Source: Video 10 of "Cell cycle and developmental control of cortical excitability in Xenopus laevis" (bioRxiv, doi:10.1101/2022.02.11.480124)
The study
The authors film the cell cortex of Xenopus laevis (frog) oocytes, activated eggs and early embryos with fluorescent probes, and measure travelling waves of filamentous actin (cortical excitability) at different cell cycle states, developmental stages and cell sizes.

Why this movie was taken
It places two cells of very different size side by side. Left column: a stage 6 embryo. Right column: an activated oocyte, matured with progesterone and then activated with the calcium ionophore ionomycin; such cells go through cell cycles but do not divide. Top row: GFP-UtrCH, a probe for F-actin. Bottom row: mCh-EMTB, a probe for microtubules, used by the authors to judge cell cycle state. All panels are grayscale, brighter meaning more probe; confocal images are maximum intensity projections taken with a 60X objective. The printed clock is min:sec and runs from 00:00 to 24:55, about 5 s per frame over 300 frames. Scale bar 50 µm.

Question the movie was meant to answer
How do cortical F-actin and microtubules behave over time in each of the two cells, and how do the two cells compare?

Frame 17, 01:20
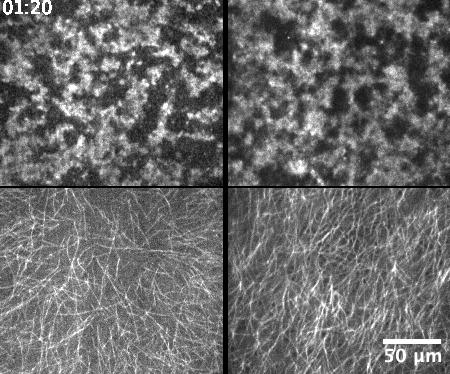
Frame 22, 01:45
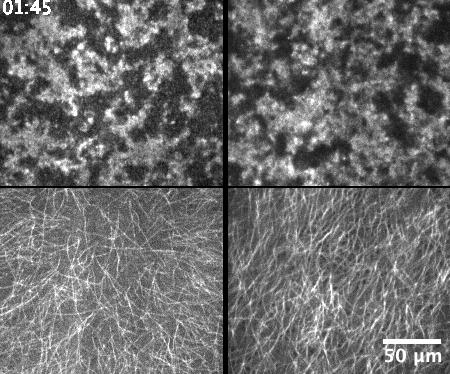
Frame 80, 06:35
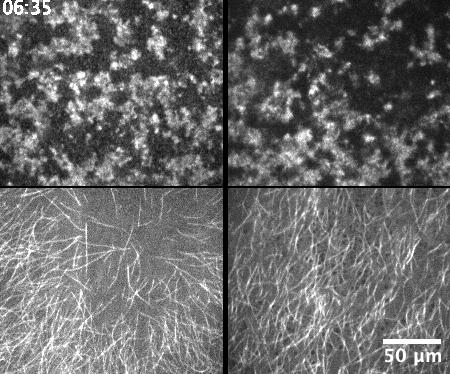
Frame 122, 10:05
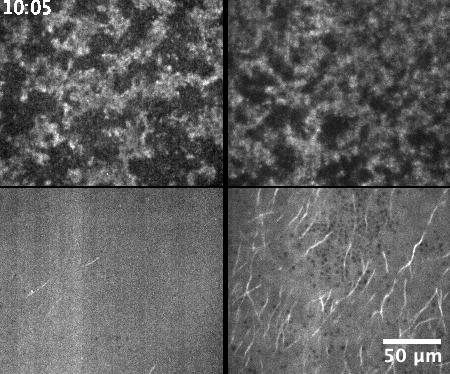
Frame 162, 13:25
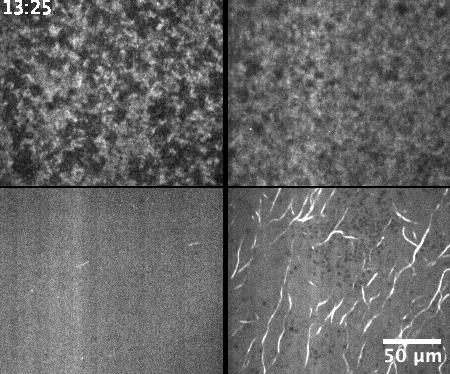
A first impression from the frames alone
A travelling F-actin clearing band, with loss and refilling crossing the oocyte cortex in the same direction. The frames show the upper/right part of the oocyte field losing F-actin by 06:20. Almost the whole field is sparse at 07:05-07:45, and it then refills as a lower-contrast meshwork by 09:15-10:40. The kymograph shows this as one long dark episode, much longer than any earlier trough. My earlier notes measured loss and refilling in the same order. A band of actin-poor cortex with an entry edge and an exit edge would be a moving window of cell cycle state in which actin assembly is blocked, distinct from both the interphase waves and the later quiet sheet. Inference: it could be a narrow Cdk1 activity window, comparable to surface contraction waves known in amphibian eggs. Neither Cdk1 nor Rho was imaged.

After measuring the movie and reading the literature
Mitotic actin thinning sweeps across frog egg
In one filmed frog egg entering mitosis, the actin just under the surface thinned out for about two minutes and then refilled, and both changes crossed the imaged patch in roughly the same direction; the paper already reports the thinning as a step of mitosis but, in the parts read, does not measure its travel.

What is missing comes first. Only one activated oocyte in one mitosis was available, no Cdk1 or Rho signal was imaged, and nothing here tests the cause.

Frog eggs are so large that mitosis need not begin everywhere at once. The first reader saw the oocyte's cortical actin vanish and return as though a band had passed, and the pixels support that. Field mean fell from 83 to 63 between frames 73 and 89 and was 82 at frame 129. A typical tile stayed below half its usual occupancy for 130 s, against 50-55 s for the deepest interphase troughs. Loss and refill both ran mainly from top to bottom, R2 0.58 and 0.50, against at most 0.21 and 0.23 in interphase windows of the same cell. A mean-intensity version agreed, though its refill was tilted and slower. Microtubule images stayed steady and sharp. The zone is about as tall as the field, so its two edges are inferred from timing.

Movies 6 and 7 are the same cell and mitosis, enlarged or rotated, so they add no replicate. Their scale bars differ from this one 1.6-fold, leaving the loss front at either about 43 or about 70 um/min. The independent evidence is one nocodazole-treated zygote in Movie 8. Its intensity dip spread outward in 2 of 2 fitted mitoses and the fine texture that follows did so in 3 of 3, with a fit that allowed only outward travel. One cycloheximide-treated zygote showed a single episode and then none. The small-celled embryo beside the oocyte did not clear comparably.

The best explanation is ordinary mitosis arriving in spatial order. The paper already reports the clearing: at mitotic entry assembly drops, disassembly rises and occupancy falls from about 60 to 30%, then climbs to about 80% (Fig 3). It places the sparse phase in the first surface contraction wave, when Cdk1 is expected to be high (Fig 4). The reader's link to Cdk1 is therefore reasonable but untested. Two parts of the reading fail: the clearing is the opening of the quiet phase, not separate from it, and a block of assembly was not shown.

What remains is the arrival order and a rough speed, absent from the text and figures I opened (Figs 3-5, S3, S4). A travelling cell cycle state is already known: Bischof and colleagues measured a related band in starfish at 42 um/min and credit earlier work for frogs. The published version could not be opened. This is a modest new measurement of a known kind.

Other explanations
1. Chance order of ordinary waves dying out. For: waves are nearly as large as tiles, half the variance is unexplained, n = 1 oocyte. Against: loss R2 0.58 vs at most 0.21, duration over 2 times longer, mean-intensity fit agrees. About 0.08.
2. Focus, tilt or cortex leaving the plane. For: surface contraction is expected then. Against: EMTB mean steady and sharp, drift small. A small z-shift affecting only the actin layer was not tested. About 0.03.
3. Bleaching or probe loss. Against: signal returns by frame 129. Under 0.01.
4. Mechanical relaxation thins the actin. For: SCWa is a relaxation wave. Against: little lateral drift of EMTB; the paper states waves are insensitive to myosin-2 inhibition. Local strain was not measured. About 0.05 as cause.
5. Microtubule withdrawal drives the clearing. Against: the nocodazole-treated control zygote still shows it (treatment from Fig 4 legend). Actin seems to fall first in the oocyte, but this was not tested tile by tile. About 0.03.

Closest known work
Nearest: the source preprint (opened): same clearing, apparently the same cell series (inference); spatial order not measured.
PMC5636809, Bischof 2017 (opened in passages): starfish SCW is a traveling contraction band, 42.4 um/min, set by a cdk1-cyclinB gradient; it states SCWa is a relaxation wave at M-phase entry in amphibian eggs and that metachronous cell cycle state was already shown in Xenopus. Same: band with front and rear tied to cell cycle, similar speed. Differs: starfish, meiotic exit, contractility gained rather than UtrCH signal lost.
PMC10918254 (opened in passages): summarises cycle-linked wave amplitude and occupancy; no moving front seen.
PMC11237086 (keyword only, no match). PMC7755385, PMC7314552 (abstract openings only): mitotic waves in extract.
Rankin and Kirschner 1997, Perez-Mongiovi 1998, Chang and Ferrell 2013: not opened, cited only.
LEFT AS NEW: only the arrival order and approximate speed of the actin thinning and refilling.

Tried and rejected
Movies 6 and 7 as replicates: rejected, same cell and mitosis. A first match of Movie 6 failed (r 0.32-0.41) because printed scale bars were trusted; Movie 7 first failed (r 0.12-0.20) until rotated. Loss-recovery correlation as proof: rejected. Movie 7 net-loss map: R2 0.20-0.29 against 0.02-0.12 in control windows, same direction after rotation, but not independent. 'Later stages travel more slowly': dropped, because in mitosis 2 the intensity dip (68) is slower than the fine-texture entry (89 um/min), although exit is slower than entry in 3 of 3. Embryo MT loss has its own gradient (R2 0.57), not pursued. Six literature searches found no frog actin front map.

